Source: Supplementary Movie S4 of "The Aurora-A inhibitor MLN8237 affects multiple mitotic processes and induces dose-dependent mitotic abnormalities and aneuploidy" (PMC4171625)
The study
The authors treat human U2OS osteosarcoma cells with MLN8237 (Alisertib), a small-molecule inhibitor of the mitotic kinase Aurora-A, at doses from 5 to 250 nM, and follow single cells as they enter and go through mitosis. Cells are held at G1/S with thymidine, released, and given the drug 6 h later.

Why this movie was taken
It is an example of mitosis in an MLN8237-treated culture; the dose for this movie is not stated. Single panel, label-free differential interference contrast (DIC, grey), 40x objective, no fluorescent marker. One frame about every 5 min; the printed clock runs from 0 to 179 min. What time zero marks is not stated for the movie. Scale bar 10 µm.

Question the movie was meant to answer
How does a cell in a treated culture go through mitosis, and what happens to the cell or its products afterwards?

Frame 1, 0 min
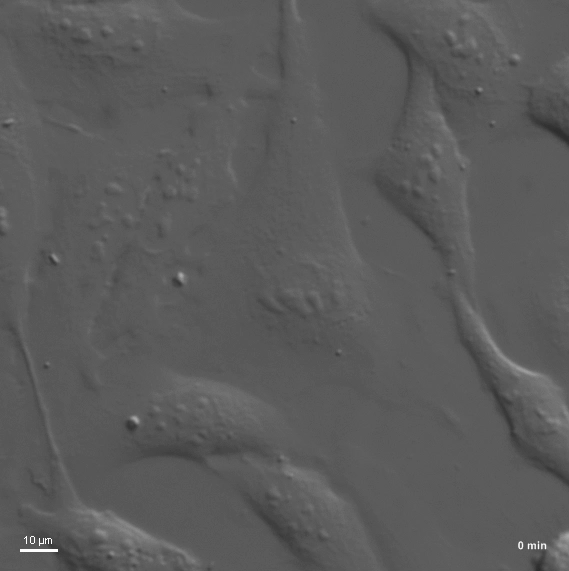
These are human U2OS osteosarcoma cells, adherent tumour cells that normally spread flat in interphase, then round up, condense their chromosomes and build a bipolar spindle to divide. Aurora-A drives much of that assembly: it helps centrosomes mature and separate, and with TPX2 it promotes microtubule growth around chromosomes. Inhibiting it with MLN8237 could therefore delay mitosis, leave the spindle monopolar, multipolar or disorganised, or let cells exit with faulty chromosome segregation or no division. The movie asks which route a cell takes and what its products become. Without a fluorescent marker, spindle and centrosome defects must be inferred from chromosomes, cell shape and cleavage.

At clock zero, the clearly visible cells look like interphase cells: they are spread or spindle-shaped, hold long adhesive extensions, and show no metaphase plate or cleavage furrow. Several contain clusters of smooth bodies, probably nucleoli, which suggests that their nuclei have not yet entered late prophase, when nucleoli normally disassemble. The central cell is very thin and tapers into a long process; the short ridges near its broad end may be elongated nucleoli or surface folds, so they do not establish chromosome condensation. Any drug effect on mitosis is not yet visible, and the cells' exact cell-cycle positions remain unknown.

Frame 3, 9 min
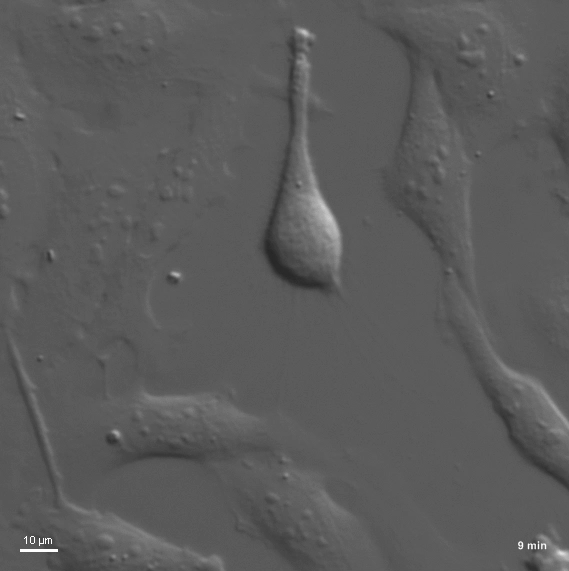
The central cell is rounding up, probably as it enters mitosis. It starts gathering its thin sheet inward by 4 min, then pulls in most of it over the next 5 min, thickening into a smooth, pear-shaped body. In other cells, Cdk1 activity loosens focal adhesions while Ect2 and RhoA tighten cortical actomyosin against rising internal pressure, making room for a spindle. The long process shortens more slowly, its tip now lumpy, and a fine strand opposite it is probably a retraction fibre still holding the substrate.

The ridges are gone by 4 min, before most of the rounding. This fits nucleolar breakdown, so the cell was probably already in late G2 or prophase at clock zero, though smoothing of surface folds could look the same. Chromosomes are not resolved. Simple detachment remains possible, but neighbours stay spread with their nucleoli. If this is mitotic entry, any Aurora-A inhibition has not prevented it; spindle assembly is still untested.

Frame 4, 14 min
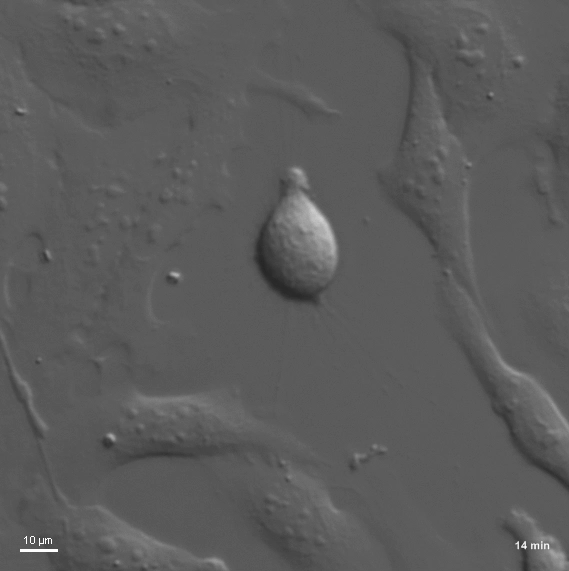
The central cell has now reeled in its long process, finishing most of its rounding. The tip travels roughly 35 µm toward the body within 5 min, at least 7 µm/min on average, leaving only a short, knobbly stump on an egg-shaped body about 20 µm wide. So the process, slow to shorten before, has caught up. This speed suggests that its distal adhesions let go and tension stored in cortical actomyosin pulled it back; the stump is probably cytoplasm and slack membrane bunched faster than the body could absorb them.

Several fine strands fan out from the opposite end, as retraction fibres do. In other cells, such fibres anchor the rounded cell and help orient its spindle. They make complete detachment less likely, and prometaphase is now plausible. The cell's interior looks coarser, but chromosomes cannot be told from organelles or surface folds, and no metaphase plate shows. Spindle assembly, where Aurora-A inhibition should matter, remains unread.

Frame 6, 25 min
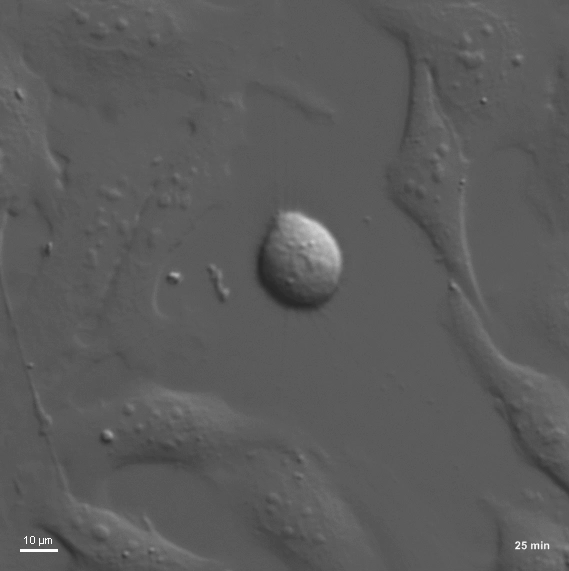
The central cell has nearly finished rounding by absorbing the last of its process. The stump shrinks by 19 min and is only a shallow shoulder by 25 min, while overall length falls from about 35 to 25 µm and width barely changes, near 21–22 µm. Cortical tension is probably pulling the bunched membrane and cytoplasm into the body, now more slowly than during the fast recoil. Fine fibres now leave several sides of the cell, so it still appears tethered to the substrate. This further favours mitotic rounding over detachment.

Inside, the evenly coarse texture has given way by 25 min to a few distinct granules around a smoother, grooved central region. This could be condensed chromosomes and an early spindle pushing organelles aside, as in prometaphase of other cells, but surface folds would look similar. No aligned plate or furrow is visible. At this early stage, that cannot be blamed on Aurora-A inhibition; a delay would show only as failure to align later.

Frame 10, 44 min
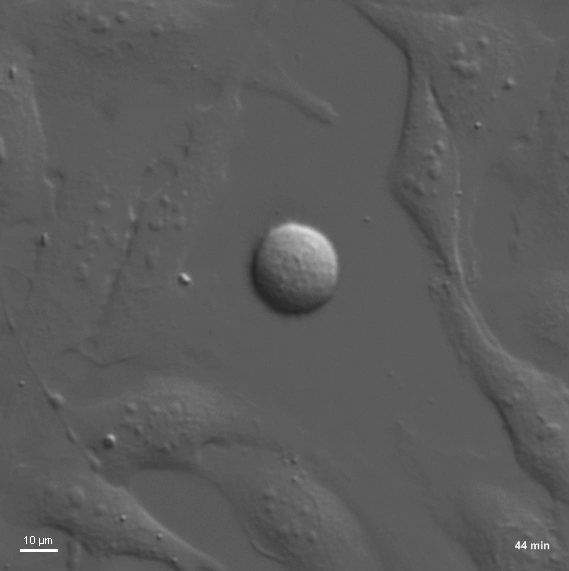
The central cell is holding its mitotic-like rounded state, with only slow shape relaxation left. The shallow shoulder from the old process flattens further, and the body goes from about 26 by 22 µm to about 24.5 by 23 µm in 19 min, as expected if cortical tension and internal pressure are nearly balanced. Fringing fibres are fainter by 44 min, perhaps because some have let go, though focus could hide them; the cell stays in place.

The smoother, grooved centre noted at 25 min is replaced by a fairly even pebbled texture by 30 min, so it was weak evidence for a spindle and may have been a surface fold. No plate, anaphase separation or furrow appears. The cell has been rounding or round for roughly 40 min, and unperturbed U2OS cells can take about that long to reach anaphase, so Aurora-A inhibition need not be delaying it yet. A plate facing the viewer or below focus could also be missed.

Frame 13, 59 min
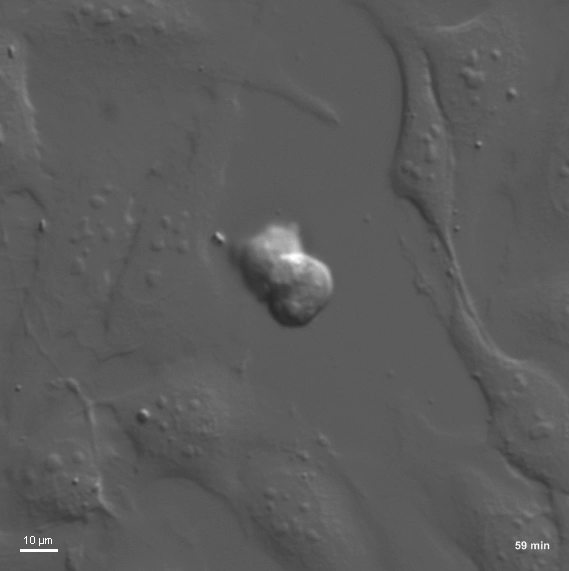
The central cell has abruptly lost its rounded shape and is most likely cleaving along a tilted axis. It stays round through 55 min, then by 59 min is about 29 µm long, with deep clefts between at least two lobes. In other cells, falling Cdk1 activity after anaphase onset lets Ect2 activate RhoA at the cell equator, and an actomyosin ring can furrow the cell this quickly.

One lobe is blurred while its partner is sharp, so the two probably sit at different heights; in DMSO-treated cells of the same series, the two halves part side by side with both in focus. A division axis tipped out of the substrate plane would do this. Aurora-A is reported to affect spindle orientation by modulating cortical NuMA (PMC6240335), so tilt could itself be a drug effect. The blurred lobe carries an angular bulge, and a notch hints at a further subdivision, so cortical blebbing or multipolar cleavage remains possible, as does sudden blebbing at cell death. Chromosome separation is not resolved. If this is mitotic exit, it comes about 50–55 min after rounding began, against roughly 30–40 min in two DMSO-treated cells, so any delay is modest.

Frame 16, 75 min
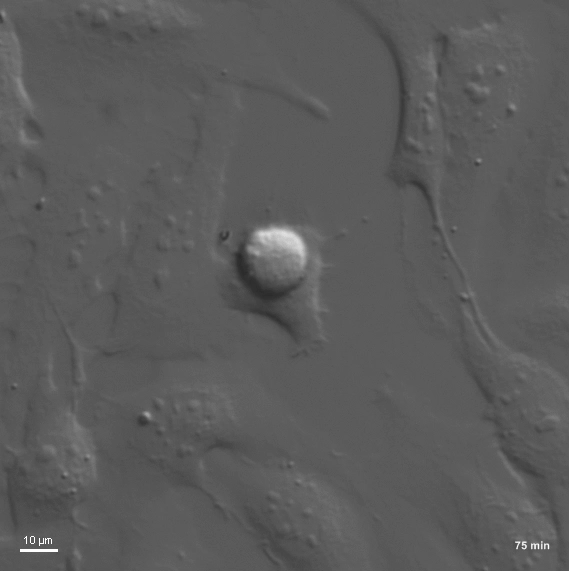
The cell has most likely left mitosis and is now re-adhering, with its two products probably stacked instead of lying side by side. The lobes overlap by 64 min. By 69 min a thin sheet spreads on the substrate around a rounded body, and at 75 min it reaches about 15 µm beyond that body, with fine fibres and a concave edge between what are probably adhesive corners. In other cells, falling Cdk1 activity lets focal adhesions and Rac-driven lamellipodia return.

The body is about 18 µm across, down from 23 µm; if spherical, it holds roughly half the original volume, so it could be one daughter perched on a flattening sister. That would fit a spindle tilted from the substrate, and Aurora-A inhibition is known to misorient spindles, although a daughter could also have slid on top. A regressed furrow leaving one cell with a domed centre remains possible. Spreading argues against immediate death, and the suspected further subdivision has not persisted, weakening the multipolar reading.

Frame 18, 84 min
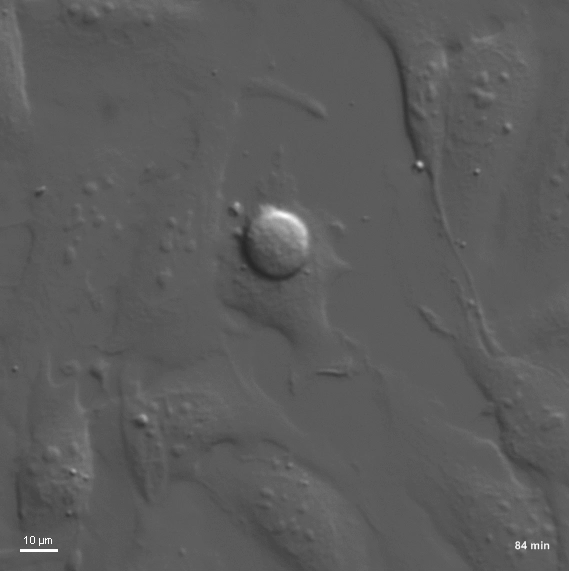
The two probable daughters are now behaving differently: the lower one keeps spreading while the upper one stays round. The sheet's concave margin hardly moves, but past its corner a very thin lamella pushes outward, and by 84 min a ridge about 10 µm long, probably a ruffle at its leading edge, lies nearly 30 µm from the round body. On a second side two short protrusions appear by 79 min, and one widens into a pointed lamella by 84 min; faint material also reaches beyond the opposite side of the body. This fits Rac-driven actin growth, with new adhesions setting the corners. Meanwhile the round body stays about 17–18 µm across and shifts roughly 4–5 µm relative to stationary neighbours.

In DMSO-treated cells of this series, both daughters sit side by side and have lost most of their height 15–20 min after cleavage; here the round body persists at 25 min. In the same series, MLN8237-treated cells that exit mitosis undivided re-spread as one broad mound, without a small sphere above a large sheet. Two stacked cells are therefore favoured, although no boundary or second nucleus is resolved. The body carries a small bulge and tiny blebs, which are common on cells leaving mitosis and do not indicate death.

A neighbour's adhesive corner also lets go by 84 min, probably ordinary interphase motility.

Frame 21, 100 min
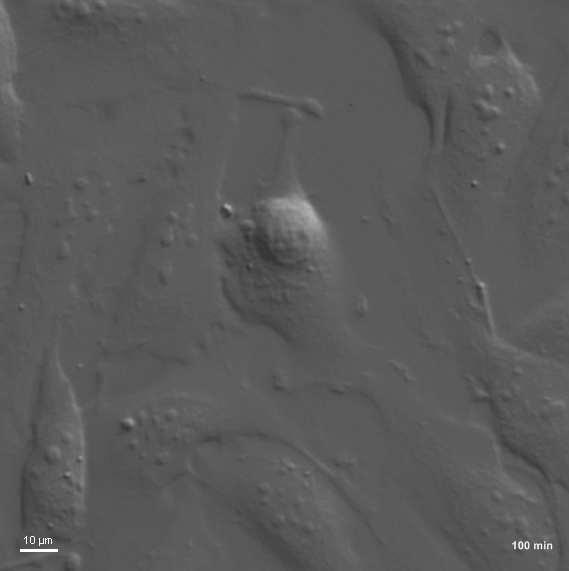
The upper daughter is now flattening too, beside a probable sister that is already spread. Until 89 min she keeps a sharp dome edge. By 94 min one flank begins to slope toward the substrate, and by 100 min she is a lower, angular mound about 20 µm wide. Her relaxing cortex is probably yielding to adhesion and actin-driven spreading. She has held her dome for about 40 min after cleavage, against 15–20 min for daughters in DMSO-treated culture, probably because sitting on her sister gave her little substrate to grip.

A faint strand already reaches about 20 µm from the body by 89 min, then thickens into a tapered process with a broadened tip, probably a new adhesion site, perhaps guided by an old retraction fibre. Meanwhile the pointed side lamella smooths into a nearly continuous edge, as if under tension.

Granules and ridges now crowd the sheet beside the mound, but they lie outside its still traceable lower edge. They are probably the lower daughter's own organelles, gathering near her nucleus and exposed as the upper daughter shifts away. Failed cleavage is not excluded, since neither nuclei nor a cell boundary can be resolved.

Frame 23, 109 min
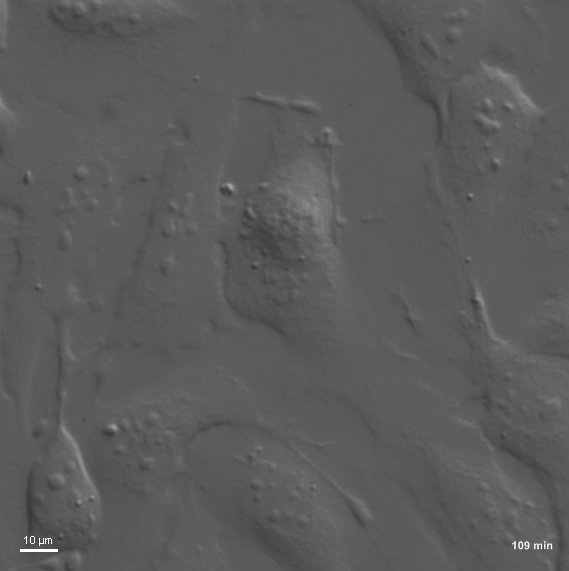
The upper daughter has now lost her dome and is spreading beside her probable sister, so both are returning to an interphase shape. By 105 min her dome edge is softening and small ruffles line the outer flank. By 109 min a broad lamella reaches about 15 µm past the old dome on the side away from the first sheet, ending in a knobbly corner joined to a taut, straight edge. The slender process fades as this lamella fills in beside it, so it was probably a transient foothold. Rac-driven actin growth against a softened cortex, with adhesions fixing the corner, would explain this.

Granules now cover the former dome, while a second patch stays separate in the older sheet, and the two regions advance in opposite directions. This fits two daughters spreading away from each other better than one cell sharing its organelles, though with no boundary or nucleus resolved, failed cleavage is not excluded. Flattening without persistent blebbing argues against death.

Nearby, a spindle-shaped neighbour draws its body in behind a thinning process; its apparent nucleolus remains, so mitotic entry is not shown.

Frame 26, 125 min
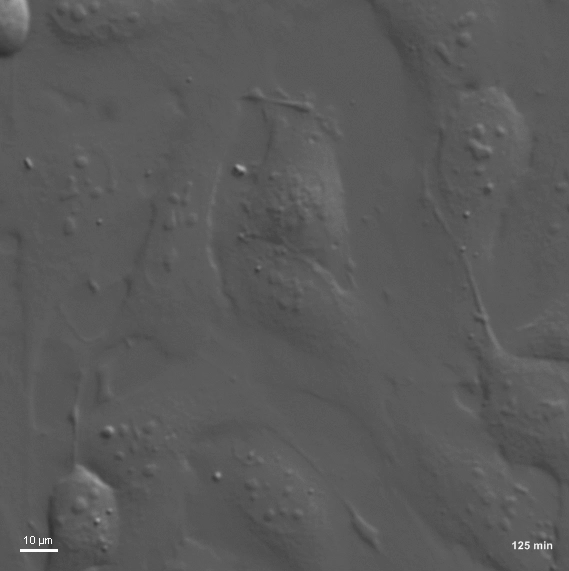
The two daughters are now flattening against each other, and a border appears between them. A short ridge rises on the outer flank by 115 min, extends between the two granular patches by 120 min, and by 125 min forms a nearly continuous border about 30 µm long. It probably marks where the daughters' ruffling edges meet or overlap. The patches, about 24 µm apart, would then be each daughter's organelles crowded around its nucleus. This strengthens the case for two cells, although a fold across one cell could look similar and nuclei are still unresolved.

The later-spreading daughter loses most of her remaining dome and consolidates her lamella into a long, smooth edge, consistent with falling cortical tension and strengthening adhesion. Two products would mean any Aurora-A inhibition here did not block cytokinesis; chromosome segregation remains untested.

The spindle-shaped neighbour rounds further but keeps its apparent nucleoli. Another cell, only partly in view, shows a smooth, rounded edge by 125 min, possibly mitotic entry.

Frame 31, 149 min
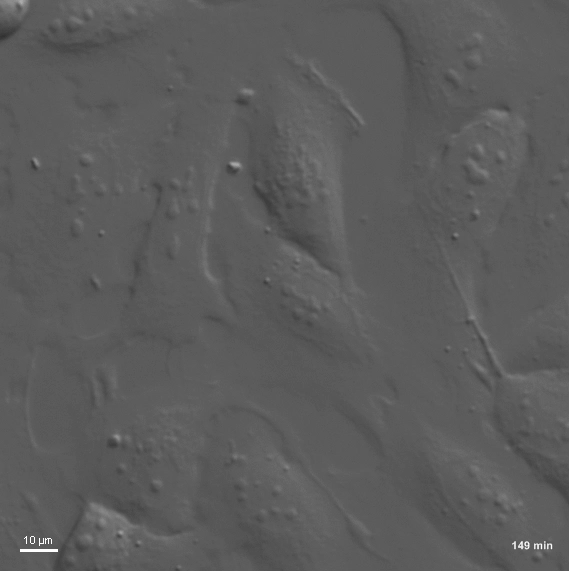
The movie now strongly supports completed division: two daughters are pulling apart as separate, polarised cells. Their border deepens into a continuous cleft by 134–139 min, and their granular patches move from about 23 to 34 µm apart by 149 min. A fold across one cell would hardly persist while the two sides travel apart.

The later-spreading daughter does most of the moving. She draws in the flank beside her sister, lengthens away from her, and turns her knobbly front ruffle into an oblique ridge about 20 µm long by 149 min. This is probably driven by Rac and Arp2/3, with actomyosin pulling the rear along. A straight ridge that had stood at her front since before the mother divided, and that joins a neighbouring cell, disappears by 144 min as she advances past it; it was probably that neighbour's process or fold, not her own edge. Both daughters stay adherent without blebbing, so any Aurora-A inhibition has prevented neither cytokinesis nor early migration. Nuclei remain unresolved, so missegregation or micronuclei are not excluded.

The rounded neighbour spreads again from 139 min, nucleoli still visible: its rounding was motility, not mitotic entry.

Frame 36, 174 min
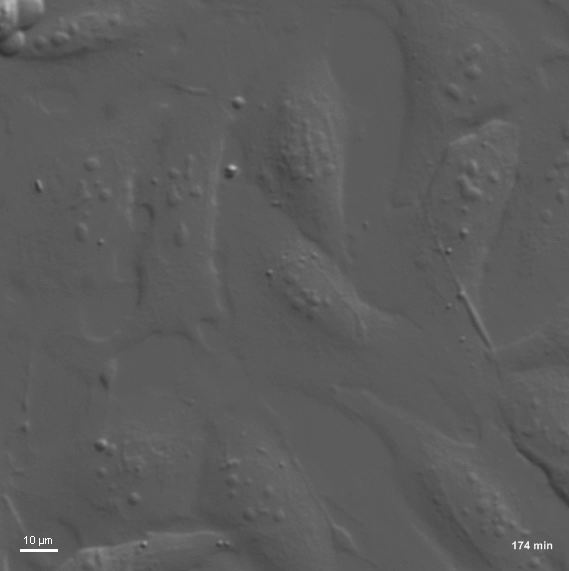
The two daughters keep separating, but more slowly, and each now points away from its sister. Their granular patches go from about 34 to 38 µm apart in 25 min, mostly because the later-spreading daughter advances. Her rear narrows into a tapered tail, probably squeezed by actomyosin, and the shadowed cleft fades as the facing margins flatten.

Her 20 µm front ridge is gone by 154 min. The other daughter raises a longer ridge at her outer end at 164 min; by 169 min it too is gone, leaving a tapering protrusion. Such brief folds fit Rac-driven ruffling, as adhesions fail to hold the edge down. The daughters still touch near the tail, so abscission is unproven, and nuclei remain unresolved.

The partly visible cell that was rounded at 125 min becomes several smooth lobes by 174 min. This could be mitotic exit with blebbing, resembling the central cell's, or death.

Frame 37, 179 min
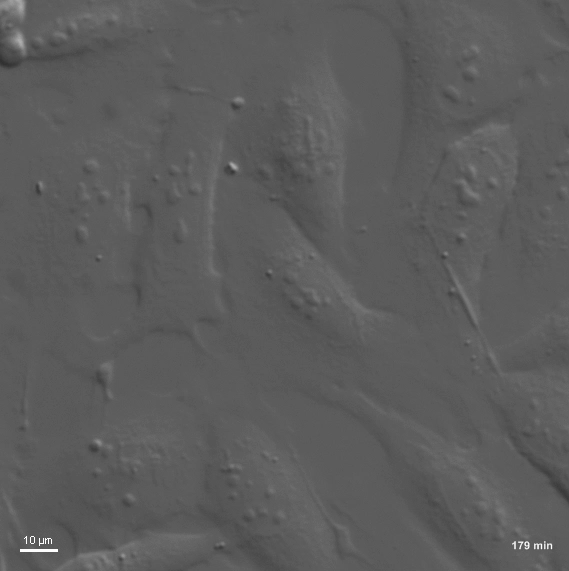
The two daughters end the movie adherent, elongated and pointing away from each other. Their granular patches remain about 39–40 µm apart, so bulk separation has nearly stalled while the contact between them is remodelled. The tail of the later-spreading daughter thins further, probably as rear adhesions release, and her sister's facing margin becomes one smooth border over 30 µm long, sharper than at 174 min. A few rounded bodies in that sister resemble the neighbours' nucleoli and may be nucleoli re-forming. A cytoplasmic bridge could still persist beneath the contact.

The partly visible cell changes from several lobes to two main ones with a cleft between them. Such quick loss of lobes favours bleb retraction or cytokinesis over the swelling of a dying cell, but death remains possible.

The followed cell thus rounded, exited mitosis within about an hour and divided in two, probably along an axis tilted out of the substrate plane that left one daughter perched on the other. If Aurora-A was inhibited, bipolar division still went through, and the visible defect is its orientation. The perched daughter recovered by spreading late beside her sister. Chromosome segregation, aneuploidy and later fate remain untested.

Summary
An adherent cell dividing must release most of its adhesions, round up to make room for a spindle, split, and then re-attach. The central U2OS cell is spread at 0 min, gathers in its sheet by 9 min and recoils its long process by 14 min. By 25 min it is nearly round and fringed with fine fibres, probably retraction fibres. Cortical actomyosin and internal pressure probably hold this shape until 55 min; chromosomes and spindle are never resolved. At 59 min the cell cleaves, most likely along a tilted axis: one lobe is in focus and the other is not, and by 64 min they overlap. From 69 min the lower daughter spreads as a thin sheet while the upper one sits on her as a sphere about 18 µm wide. The upper daughter is still round at 84–89 min and flattens only by about 109 min. A border between two granular patches appears by 115–125 min. The patches move from about 23 µm apart to 39–40 µm by 179 min, leaving two elongated, adherent daughters and confirming division into two.

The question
The movie largely answers it: this cell divides in two, but probably mis-oriented, so its daughters emerge stacked instead of side by side. It enters mitosis within 10 min of the start and cleaves about 50–55 min later, without a long arrest; two DMSO-treated cells in the companion control take roughly 30–40 min from rounding to cleavage. Those controls cleave with both halves in focus and side by side, and their daughters lose most of their height 15–20 min later, against 40–45 min for the upper daughter here. The other treated movies of the series show different outcomes, three daughters or exit without division, so this one fits the mis-oriented phenotype that the authors list for MLN8237. The 59, 64, 75 and 84 min frames carry the tilt; 125 and 179 min carry completed division. Abscission is unproven because the daughters still touch. Spindle poles, segregation and micronuclei cannot be judged in DIC. One followed cell with an unstated dose cannot prove that the drug caused the tilt.

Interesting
1. The upper daughter stays round while the lower one spreads (69–100 min). Aurora-A is reported to affect spindle orientation through cortical NuMA (PMC6240335), and adhesion in mitosis helps keep the spindle in the substrate plane so that both daughters stay attached (PMC7614879). Her delay may simply reflect lack of substrate, because control daughters can also spread a few minutes apart. Confidence is fairly high for stacking, moderate for a tilted spindle as its cause and low for the molecular route. Three-dimensional imaging of labelled chromosomes, centrosomes and membrane, counting tilt angles with and without drug, would test it.

2. The later-spreading daughter refills ground the mother occupied, and her outer edge at 125 min lies close to the mother's edge at 0 min. In other cells, retraction fibres and retained adhesions guide daughters back into the mother's footprint (PMC7614879), and could do so even for a daughter born off the substrate. Confidence is moderate for the overlap, low for the mechanism; neighbouring cells may simply confine her. Imaging active integrin and membrane, cutting fibres by laser, or using micropatterns would test this.

3. A neighbour rounds by about 125 min, keeps its nucleoli and spreads again from 139 min. Rounding can thus occur without mitosis and could inflate counts of mitotic entry or failed division. Confidence is fairly high that it stayed in interphase. A histone reporter with a Cdk1 activity sensor would confirm it.

